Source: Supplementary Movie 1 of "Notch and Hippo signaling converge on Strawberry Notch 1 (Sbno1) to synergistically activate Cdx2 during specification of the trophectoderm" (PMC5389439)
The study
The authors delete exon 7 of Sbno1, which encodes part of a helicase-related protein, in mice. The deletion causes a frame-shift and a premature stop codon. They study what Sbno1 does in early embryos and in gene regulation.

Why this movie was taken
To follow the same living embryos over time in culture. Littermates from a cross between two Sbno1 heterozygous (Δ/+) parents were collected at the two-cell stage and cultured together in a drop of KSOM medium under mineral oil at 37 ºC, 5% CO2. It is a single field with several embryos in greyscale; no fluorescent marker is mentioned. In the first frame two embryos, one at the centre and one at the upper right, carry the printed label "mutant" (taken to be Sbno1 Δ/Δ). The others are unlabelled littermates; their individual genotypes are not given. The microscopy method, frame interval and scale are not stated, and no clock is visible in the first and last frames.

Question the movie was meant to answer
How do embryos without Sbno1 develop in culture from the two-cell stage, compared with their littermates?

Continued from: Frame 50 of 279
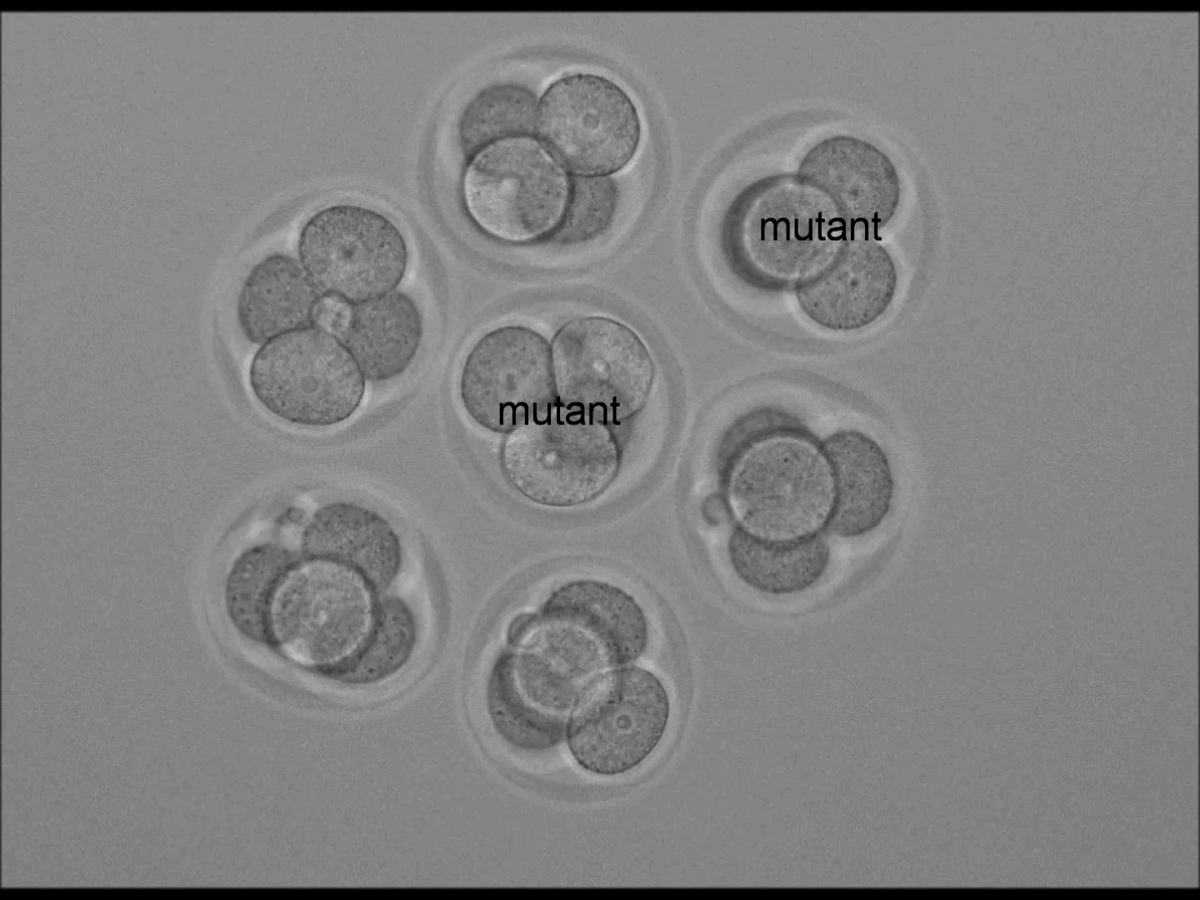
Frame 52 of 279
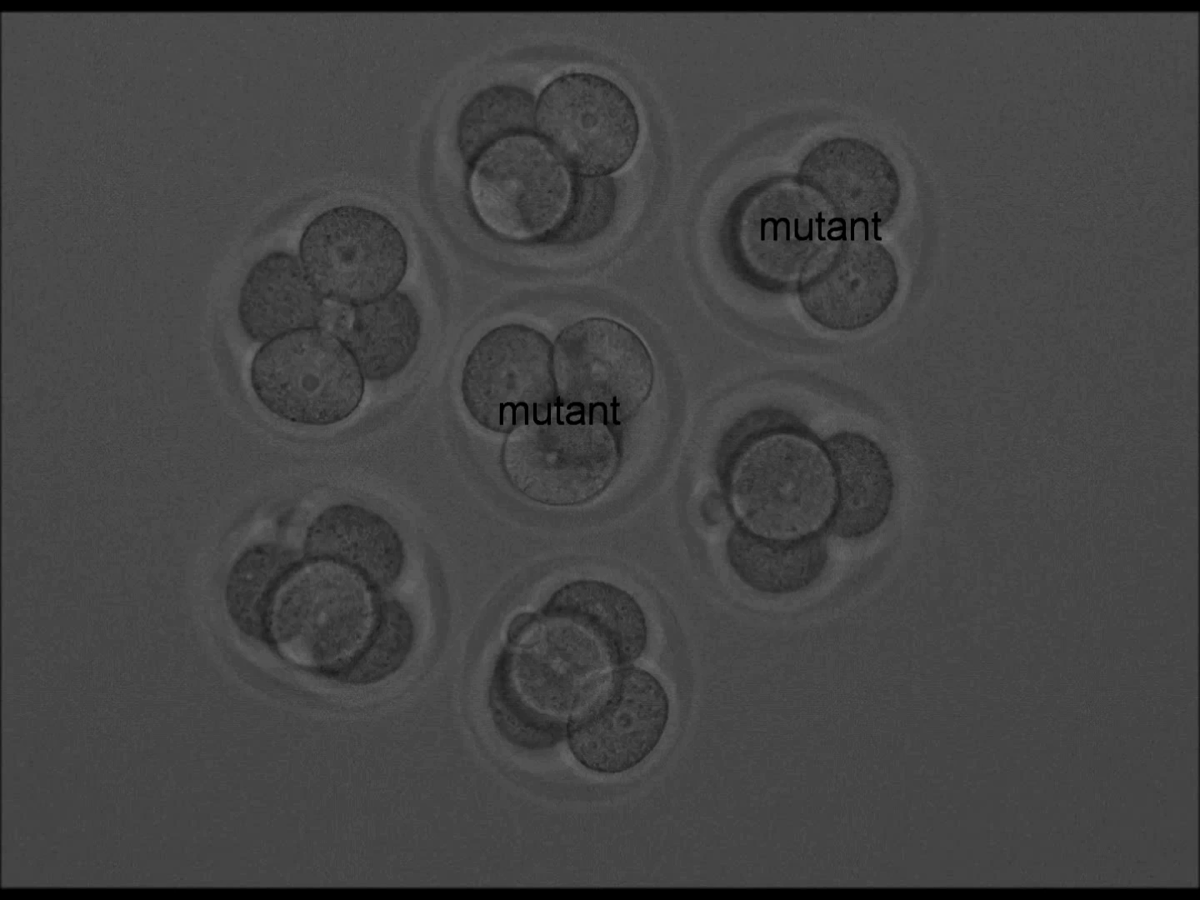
All seven embryos remain in four-cell interphase. No blastomere in either mutant or any littermate divides or compacts, and the darker picture is another exposure change. Nucleolar precursor bodies persist in three cells of the central mutant, two of the upper-right mutant and several littermate cells, so those nuclei are still intact.

From other work, these bodies are being remodelled into working nucleoli around this stage, as the embryo makes its own ribosomal RNA. Loss of a gene regulator could in principle disturb that. The bodies look ring-like in some littermate cells and smaller or paler in the mutants, but this appearance depends on how deep each nucleus lies relative to the focal plane, so it should not be read as a nucleolar defect. The mutants still keep pace with their littermates.

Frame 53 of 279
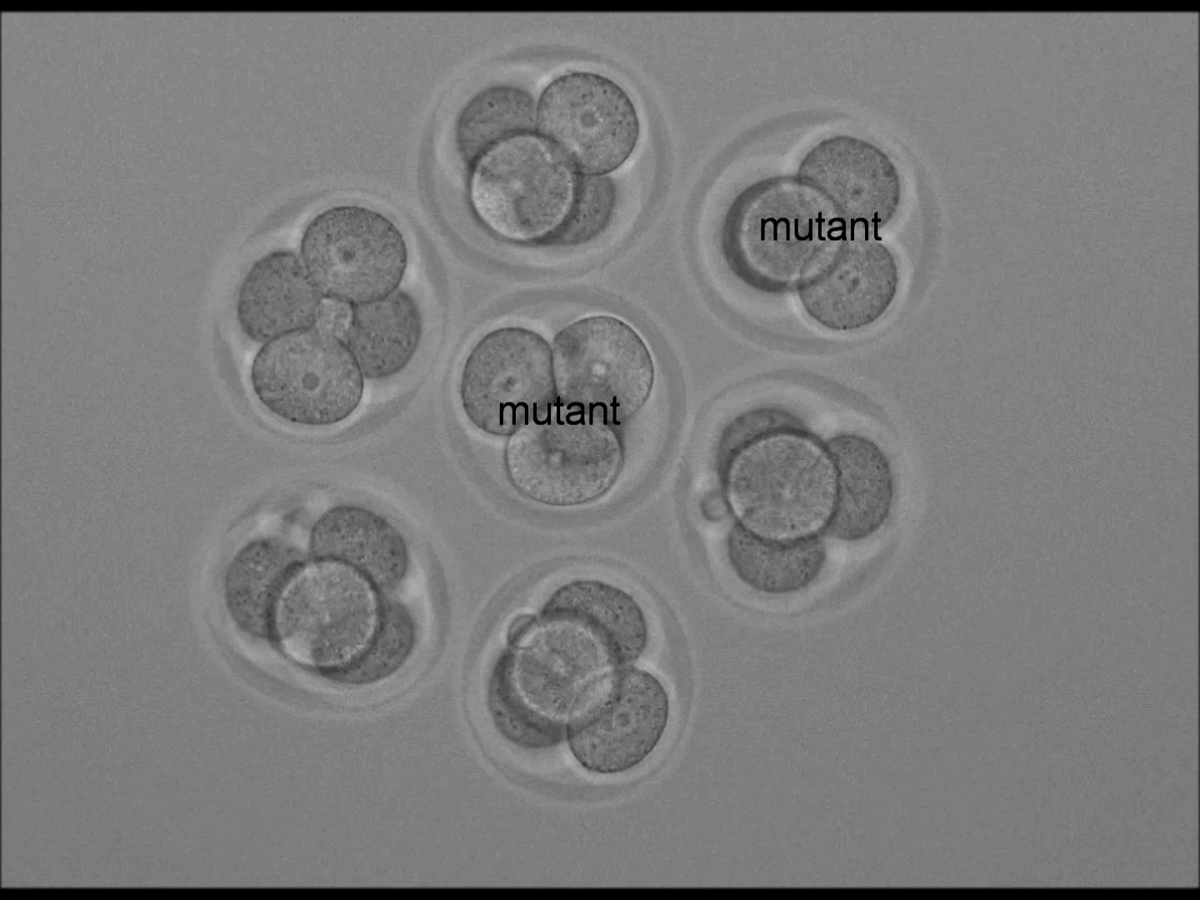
All seven embryos remain in four-cell interphase, with no blastomere in either mutant or any littermate dividing or compacting; the brighter picture is an exposure change. Nucleolar precursor bodies persist in the same cells of both mutants, so those nuclei have still not broken down for the third mitosis.

The central mutant also supports my caution about nucleolar appearance. Its upper-left blastomere now shows a dark body within a pale surround, more like the ring-like bodies in littermates, while the bodies in its other two clearly visible cells look bright. Such differences within one embryo, and between adjacent frames, probably reflect focal depth and contrast rather than a loss of nucleolar structure caused by missing Sbno1. Blastomeres in the central mutant and the lower-left littermate settle very slightly against their neighbours, consistent with loose adhesion in both. The mutants still keep pace with their littermates.

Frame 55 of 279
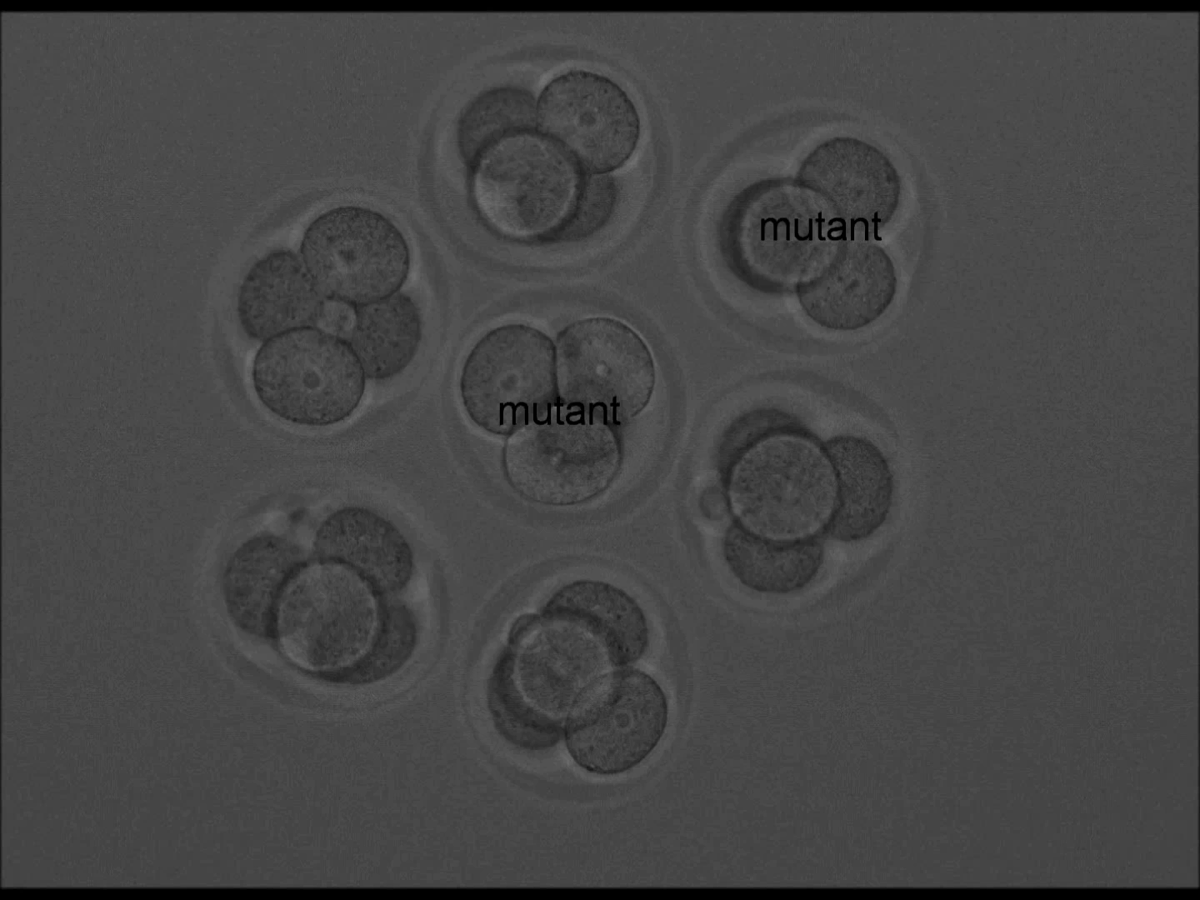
Most blastomeres are still in four-cell interphase, but two littermates are probably leaving it. The foremost cell of the lower-left embryo and that of the top embryo each kept a small bright nucleolar precursor body until one or two frames ago and have now lost it, as expected when nucleoli disassemble and the nuclear envelope breaks down for mitosis. Neither has a furrow yet, and a small focal shift could hide a body, so a division soon would be the test. The darker picture is again an exposure change.

Both mutants remain in interphase, with nucleolar bodies in three cells of the central mutant and in both clearly visible cells of the upper-right mutant; the right and left littermates also keep theirs. In the central mutant, the two upper cells keep their flat contact and the cleft above it, and no embryo shows compaction. Two littermates reaching mitosis first gives no evidence yet for or against a need for Sbno1, because embryos in this drop already differed in when they finished the second cleavage.

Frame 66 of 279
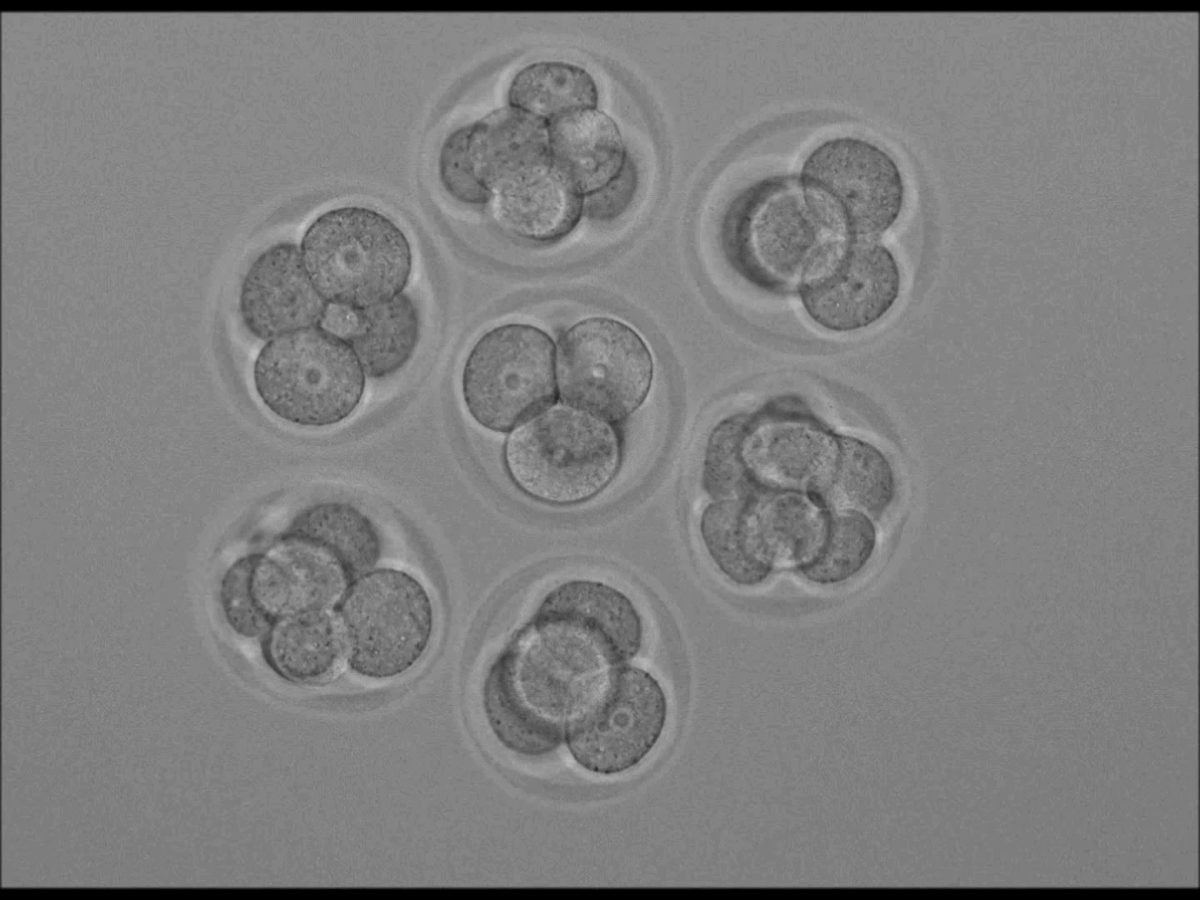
The third cleavage has started, so far only in three unlabelled littermates. The lower-left embryo divided first, splitting its foremost blastomere and leaving a large undivided cell beside smaller daughters. The top embryo's foremost blastomere split one frame later and others followed, giving about six visible cells. The right embryo came last of the three but almost synchronously, reaching seven or eight overlapping cells within about three frames. Both first divisions came in cells that had just lost their nucleolar bodies, which supports reading that loss as entry into mitosis. The daughters are still rounded, so none of the three has compacted.

Both mutants remain four-celled, with nucleolar precursor bodies still indicating interphase. The left and bottom littermates are waiting too, but they finished the second cleavage late, as did the central mutant. The upper-right mutant reached four cells at about the same time as the three now dividing, so its wait is the first hint of a lag, though one embryo cannot establish a Sbno1-dependent delay.

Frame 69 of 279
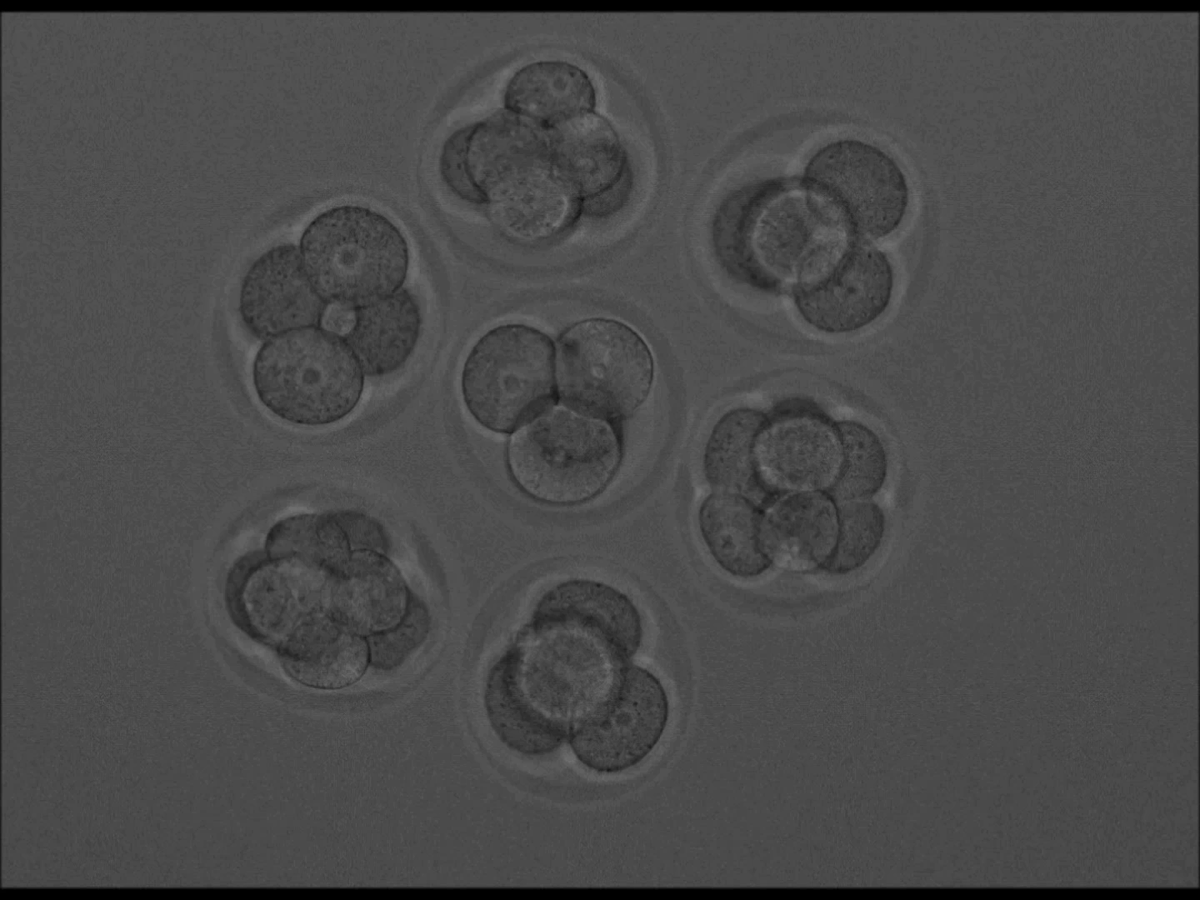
The lower-left littermate has completed most or all of its third cleavage. Its large undivided blastomere, evenly granular and probably already in mitosis, and another cell behind it both split within one frame interval. At least seven cells are now visible, with an eighth probably hidden. In the right littermate, several irregular daughters have rounded into a more regular, stacked arrangement as their cortex relaxes after cytokinesis. A nucleolar body now shows in one, consistent with return to interphase. The top littermate barely changes, and none of the three has compacted.

Both mutants are still four-celled, as are the left and bottom littermates. In the upper-right mutant, however, the uppermost blastomere has lost its nucleolar bodies and become evenly granular while its neighbour keeps them. It is probably entering mitosis, though a focal shift could hide the bodies; if it divides soon, the suggested lag is short. The central mutant keeps nucleolar bodies in three cells, so it remains in interphase.

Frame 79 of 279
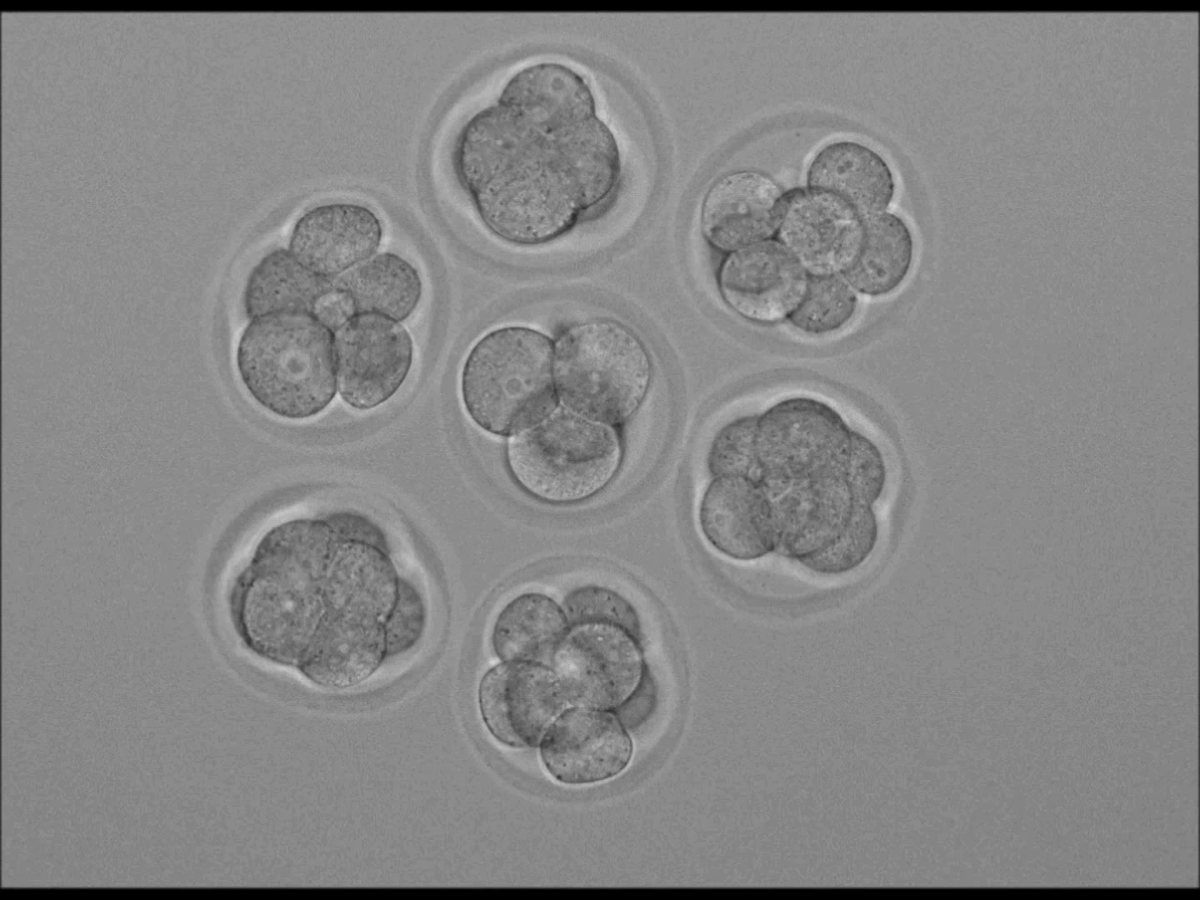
The upper-right mutant has passed through most or all of its third cleavage, so losing zygotic Sbno1 does not block it. Its uppermost blastomere, suspected of entering mitosis earlier, furrowed and split at about frame 72; further divisions over the next four frames left at least six smaller, rounded cells, with others probably hidden. It started about 15 frames after the first littermate and 8 after the third, but slightly before the bottom littermate, which began at frame 76 and now shows about seven cells. The left littermate has also begun: its uppermost blastomere split at frame 77, and its lower-right one was replaced a frame later by a smaller disc lying over a second outline, probably two daughters stacked along the viewing axis.

The central mutant alone shows no third division. Nucleolar bodies persist in its cells, indicating interphase, although the left littermate finished the second cleavage after it. This is a more convincing lag than before, but still one embryo.

The top, lower-left and right littermates are starting to compact: clefts fill in and cell borders blur as blastomeres flatten together, most clearly in the top one. E-cadherin adhesion and cortical tension probably drive this. Neither mutant is compacting, but neither has had comparable time since third cleavage.

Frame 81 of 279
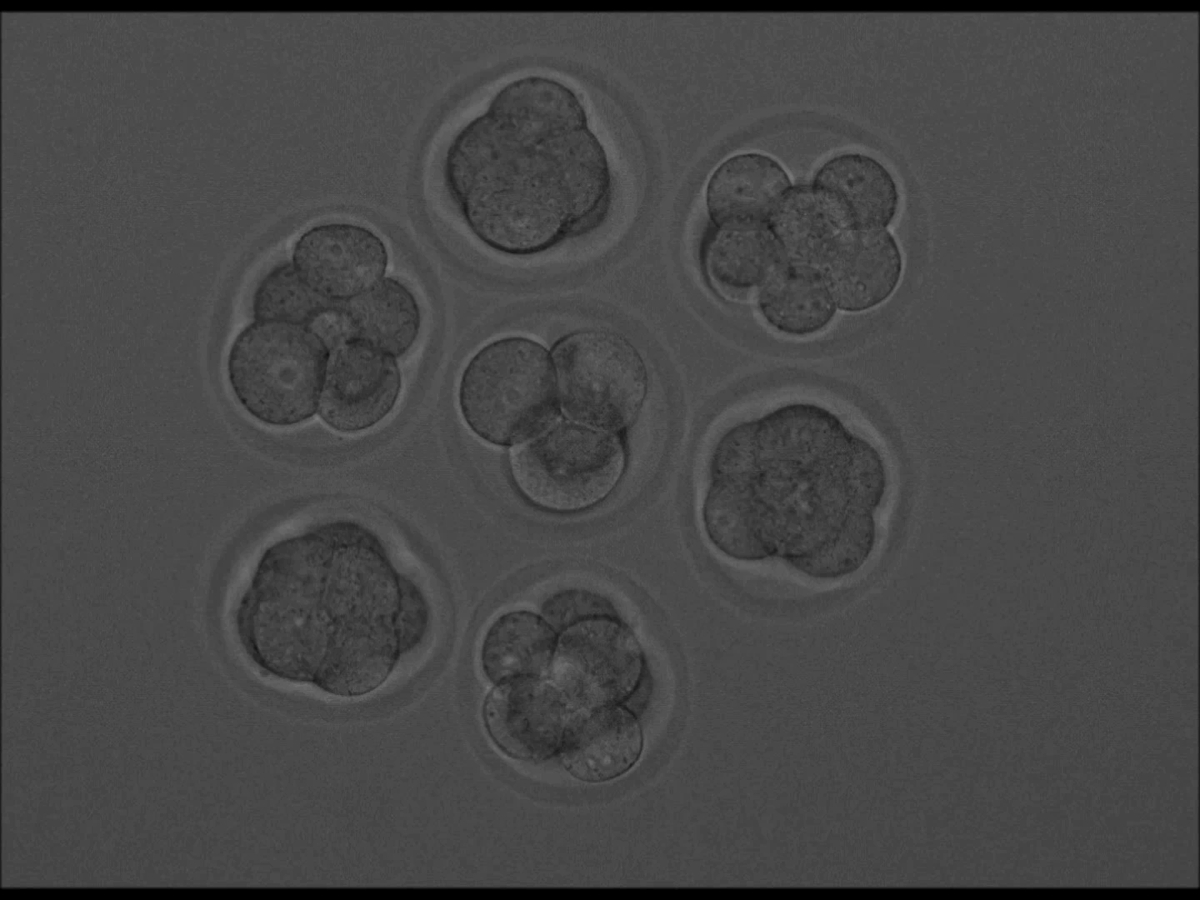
The left littermate's nuclei are re-forming after the first divisions of its third cleavage, while the central mutant stays at four cells in interphase. A nucleolar body has reappeared in the littermate's uppermost daughter and shows faintly in the front one of the two stacked lower-right cells, which also separate more clearly, strengthening the view that they are sisters divided along the viewing axis. No further cell splits there, and its large blastomere keeps a ring-like nucleolar body, so it has not yet entered mitosis. The central mutant keeps nucleolar bodies in its two upper cells, and no blastomere furrows, so its lag widens slightly.

Compaction advances in the right and lower-left littermates as blastomeres spread along their contacts and the clefts at the embryo surface become shallower. The darker exposure hides internal borders, but the smoother outlines support the reading.

The upper-right mutant's daughters shift and resettle, several with nucleolar bodies, but remain rounded and separated by deep clefts. The bottom littermate, which divided at about the same time, is equally uncompacted, so this is not yet a mutant-specific adhesion defect.

